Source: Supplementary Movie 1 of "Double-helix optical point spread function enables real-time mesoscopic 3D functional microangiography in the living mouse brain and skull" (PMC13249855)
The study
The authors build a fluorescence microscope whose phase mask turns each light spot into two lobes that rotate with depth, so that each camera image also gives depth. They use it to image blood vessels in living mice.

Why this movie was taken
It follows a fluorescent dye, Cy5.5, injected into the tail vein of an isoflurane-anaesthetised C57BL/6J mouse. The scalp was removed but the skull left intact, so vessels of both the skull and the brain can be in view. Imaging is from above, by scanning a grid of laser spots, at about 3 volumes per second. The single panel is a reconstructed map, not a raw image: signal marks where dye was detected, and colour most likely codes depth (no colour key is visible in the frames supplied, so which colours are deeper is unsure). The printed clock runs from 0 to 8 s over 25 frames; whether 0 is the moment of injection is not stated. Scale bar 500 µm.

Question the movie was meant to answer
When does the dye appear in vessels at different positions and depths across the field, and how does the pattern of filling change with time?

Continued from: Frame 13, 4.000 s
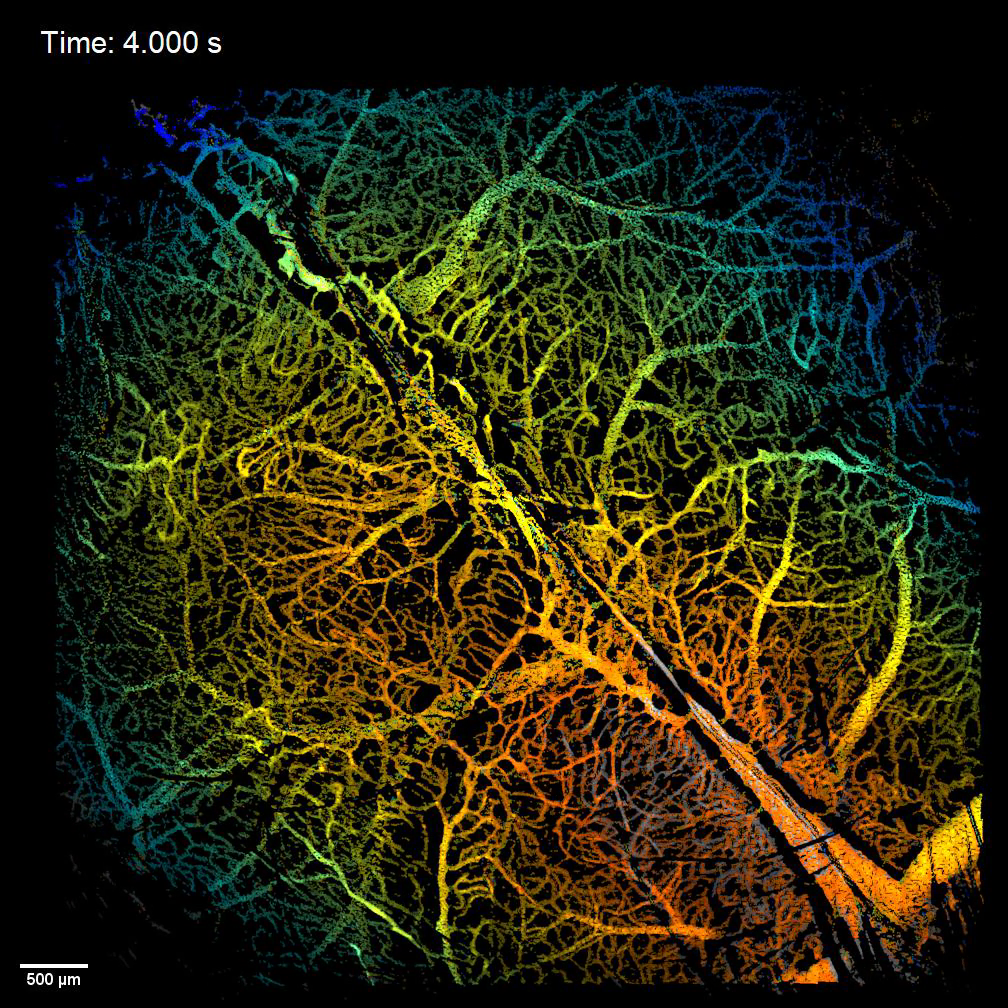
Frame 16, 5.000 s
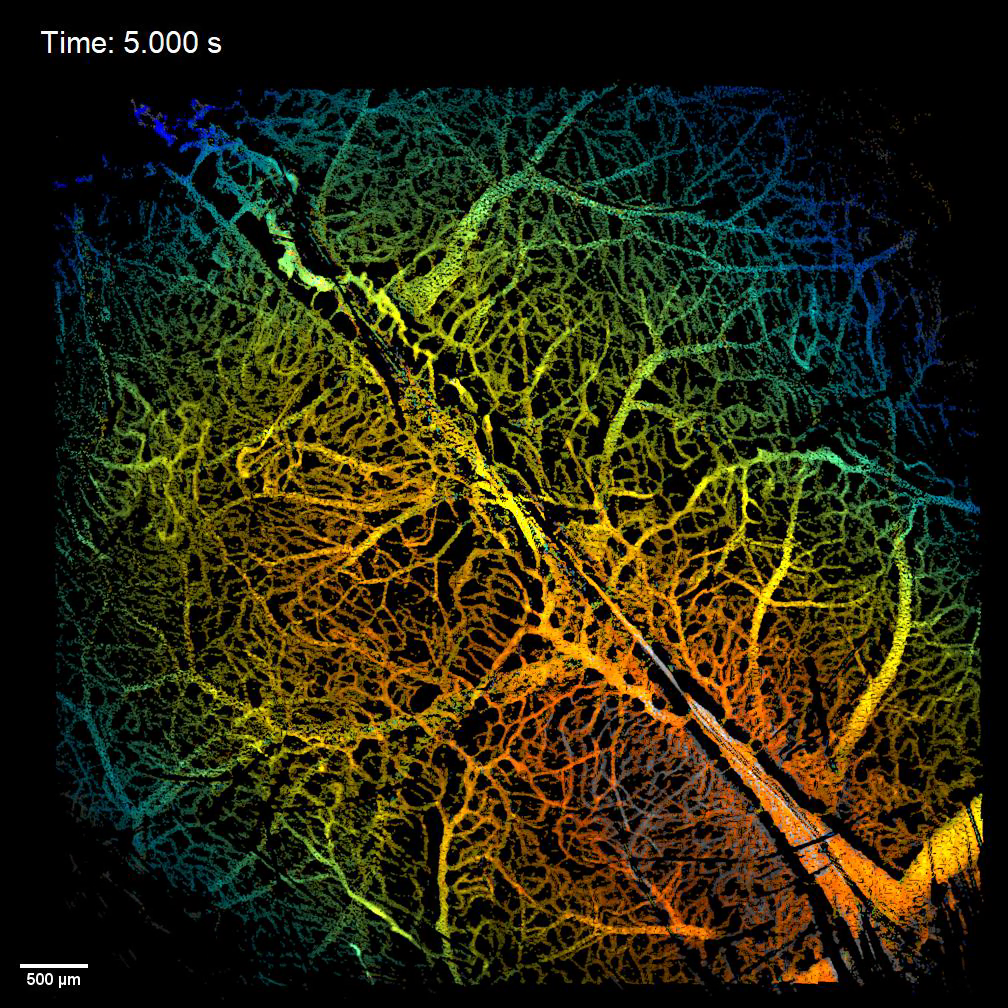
The head circulation is settling toward a mixed state as the weak second wave passes. Pial veins reach a small crest at about 4.3 s, roughly a third of a second after the arteries, and both then slip back by about 2%, so inflowing and outflowing plasma probably carry increasingly similar dye levels. The posterior sinus and its transverse branch barely change.

The remaining change is mostly in the slower bed, and it is real filling in places. A short branch beside the midline trunks becomes a distinct strand, a thin straight vessel extends from the loop that filled earlier, and the patchy band beside the anterior sinus widens. Fine branches become more continuous around the midline trunks and in the lateral patches, while looping vessels in both lateral regions dim. Probable marrow or dural microvessels therefore still receive dye as some of their neighbours lose their first-pass peak. Filling beside dimming does not suit a single change of display scale.

Thin parallel lines persist along the sinus now that its dye should be better mixed. This weakens the 1.000 s laminar-stream explanation for the midline strands; fixed features, such as the overlying suture or separate small vessels, probably contribute.

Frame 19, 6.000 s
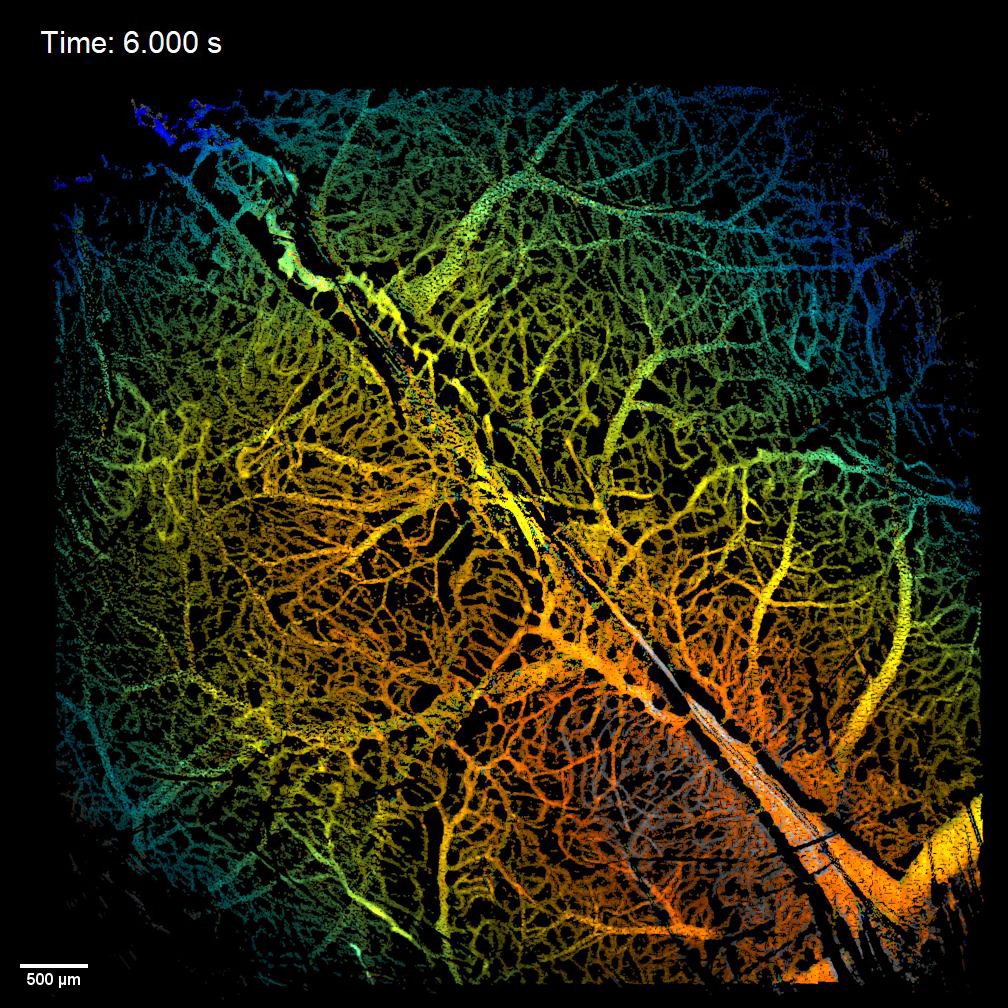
The cortical vessels hold their mixed state, but the slower bed is still filling. Arteries and pial veins drift down by only about 2% over this second, and no arterial tree brightens again. The posterior sinus, transverse branch and midline trunks barely change. Meanwhile a thin vessel at the posterior lateral edge brightens by about 7%, the strand beside the midline trunks by nearly 10%, and vessels lighting up steadily outnumber those dropping out by almost three to one. These changes are smaller than a second ago, yet they run one way, unlike flicker. Probable marrow or dural vessels are therefore still exchanging unlabelled for labelled plasma well after the brain has reached its plateau, as expected if their flow is slow; in another transcranial study, skull vessels carried blood more slowly than cerebral ones (PMC9797555).

Dark gaps between vessels shrink slightly, both near the midline and far from it. Fine vessels reaching the detection limit could do this, and so could display gain or a little escape of dye from permeable marrow sinusoids. The frames do not separate these, and a reconstruction that favours sharp spots could miss a diffuse haze.

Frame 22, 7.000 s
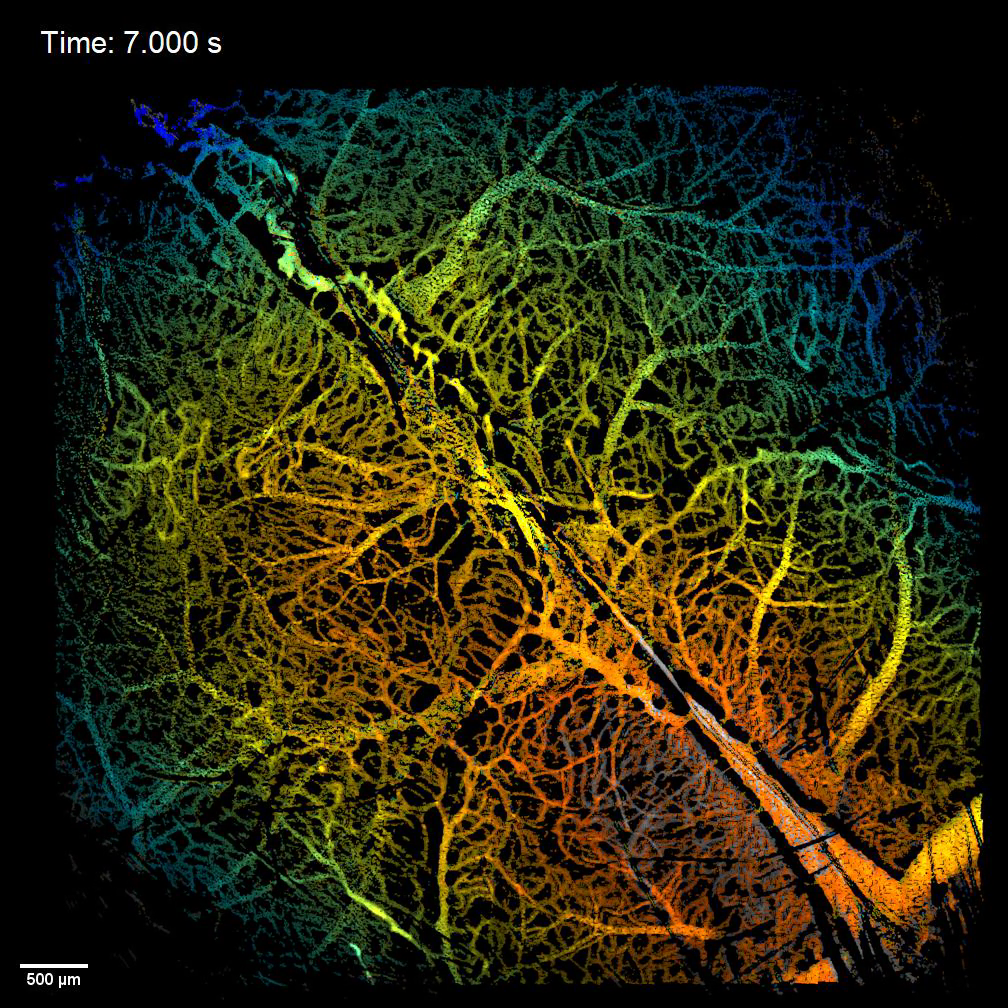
The large vessels stay in their mixed state over this second: arteries, pial veins and sinus change by about 2% or less. A mouse pumps its whole blood volume in roughly 6 to 10 s (from other work; anaesthesia slows it), so a near-plateau by now fits a bolus diluted into the circulating plasma, with clearance too slow to show clearly. The slow bed creeps upward, by about 1% on average, and the thin posterior lateral vessel gains a further 6%, so a few late routes are still catching up.

With filling times separating few vessels now, the map mainly shows where perfused vessels lie. The contrast that persists between the solid midline trunks and the grainy pial veins need not mean different dye levels; vessel size, depth and scattering by bone could sustain it. One broad, grainy vein running laterally from mid-sinus contains intermixed points of apparently different depth, so probable skull or dural microvessels may overlie it, and its graininess may partly reflect this overlap rather than washout alone.

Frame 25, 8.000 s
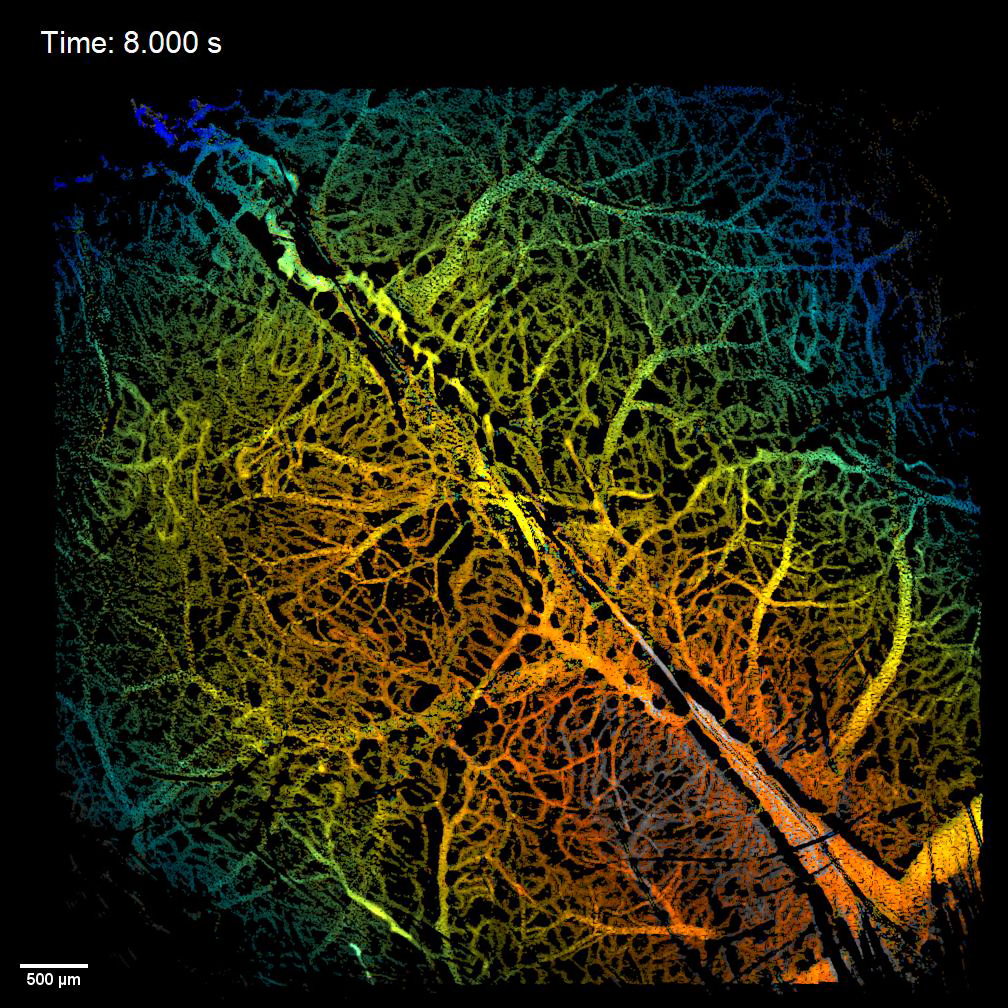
The large vessels keep their mixed state to the end of the movie, and the last slow routes are still gaining dye. Arteries and veins barely change over this second and no arterial tree brightens again. The late-filling vessels rise by another 1 to 2%, and the thin posterior lateral vessel by about 4%. Plasma dye is therefore probably nearly uniform in the brain but not quite yet in the slowest routes.

The useful timing came early. Arteries reached half of their peak brightness at about 0.5 s, the main veins and posterior sinus at about 0.8 to 0.9 s. The lateral arterial trunks began clearing by 1.333 s, and a weak second wave raised arteries at about 4 s and veins just after. Winding vessels around the midline filled mostly between 1 and 3 s, and slower ones have continued to 8 s.

Assigning that slow bed to marrow or dura rests mainly on timing and shape. Apparent depth varies mainly across the field, probably following the curve of the head. If the colour at the top of the dome is the shallowest, late vessels lie on average slightly shallower than the arteries and veins beside them, which suits skull; the offset is small, and neighbours often share a value. In a similar transcranial Cy5.5 study, deeper cortical vessels also filled before shallower skull vessels (PMC9797555). Slow cortical drainage remains possible for some of these vessels.

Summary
A tail-vein bolus reaches the mouse head by its arteries, crosses the capillaries and drains through pial veins into dural sinuses; skull and dural beds partly run in parallel. At 0 s, parts of the arterial tree already carry traces of dye. By 0.333 s dim arterial trees mark both hemispheres: presumed middle cerebral branches laterally, anterior cerebral branches near the midline. At 0.667 s fine cortical signal and the first pieces of vein appear, and by 1 s pial veins and the posterior sagittal sinus fill. Arteries reach half of their peak at about 0.5 s and main veins at 0.8 to 0.9 s, a delay of roughly 0.3 to 0.4 s. By 1.333 s the lateral arterial trunks clear while the links to the anterior cerebral branches are still near their brightest. From about 1.3 to 3 s winding vessels around the midline and in lateral patches strengthen while pial veins begin to dim from about 2 s. A weak second wave, probably recirculation, raises arteries by about 5% at 4 s and veins by about 3% at 4.3 s. Large vessels then hold a near-plateau, while a few slow routes gain dye until the movie ends at 8 s. The slow bed is probably marrow or dura, though slow cortical drainage remains possible. Display scaling may contribute to some fading and to fine-vessel visibility.

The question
Partly answered. Timing across the field is clear at the scale of a volume: arteries from 0.333 s, fine cortical signal and first vein fragments at 0.667 s, major veins and posterior sinus at 1 s. The anterior midline and an arcing vessel follow by 2 to 3 s, and slow branches continue to strengthen to 8 s. The pattern thus shifts from separate trees to veins, then to a near-stable mixed network.

Timing by depth is only weakly resolved. There is no colour key, and apparent depth mostly varies smoothly across the field. If the top of the dome is coloured as shallowest, late vessels lie on average slightly shallower than neighbouring arteries and veins, but the offset is small and neighbours often share values. The direction agrees with a similar transcranial Cy5.5 study in which cortical vessels filled before shallower skull vessels (PMC9797555). Arrival before 0 s, flow direction and differences much shorter than 0.33 s are unresolved.

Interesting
1. The patchy signal at 0 s lies along midline vessels that fill late, and a smaller patch matches the slowest posterior-lateral vessel: about half of it falls on late vessels, against 15% for shifted copies. Slow vessels may therefore retain earlier dye; marrow or suture autofluorescence could also explain it. The overlap is fairly secure, its cause is not. Test: pre-injection imaging in dye-naive mice, plus CT and marrow labelling.

2. Presumed middle and anterior cerebral trees are continuously linked in both hemispheres by 0.667 s. The links peak at about 1.333 s, when the lateral trunks are already clearing, and fade by 2 s. They are probably pial collaterals, which are abundant in C57BL/6 mice (PMC3295810); confidence is moderate. Test: track flow direction before and after middle cerebral artery occlusion.

3. The second wave shows in all four quadrants and reaches arteries before veins, about 3 s after the first arterial peak. Recirculation is the likely cause, as reported for another dye in mice (PMC3485229); confidence is moderate because the rise is only a few percent. Test: unscaled curves with simultaneous recording from a systemic artery.

4. Lateral looping vessels dim after 3 s while midline trunks stay strong and a posterior vessel is still filling at 8 s. Local skull or dural territories may drain at different rates; confidence is moderate for the difference and low for the tissue. Test: unscaled, depth-resolved dye curves in several mice.

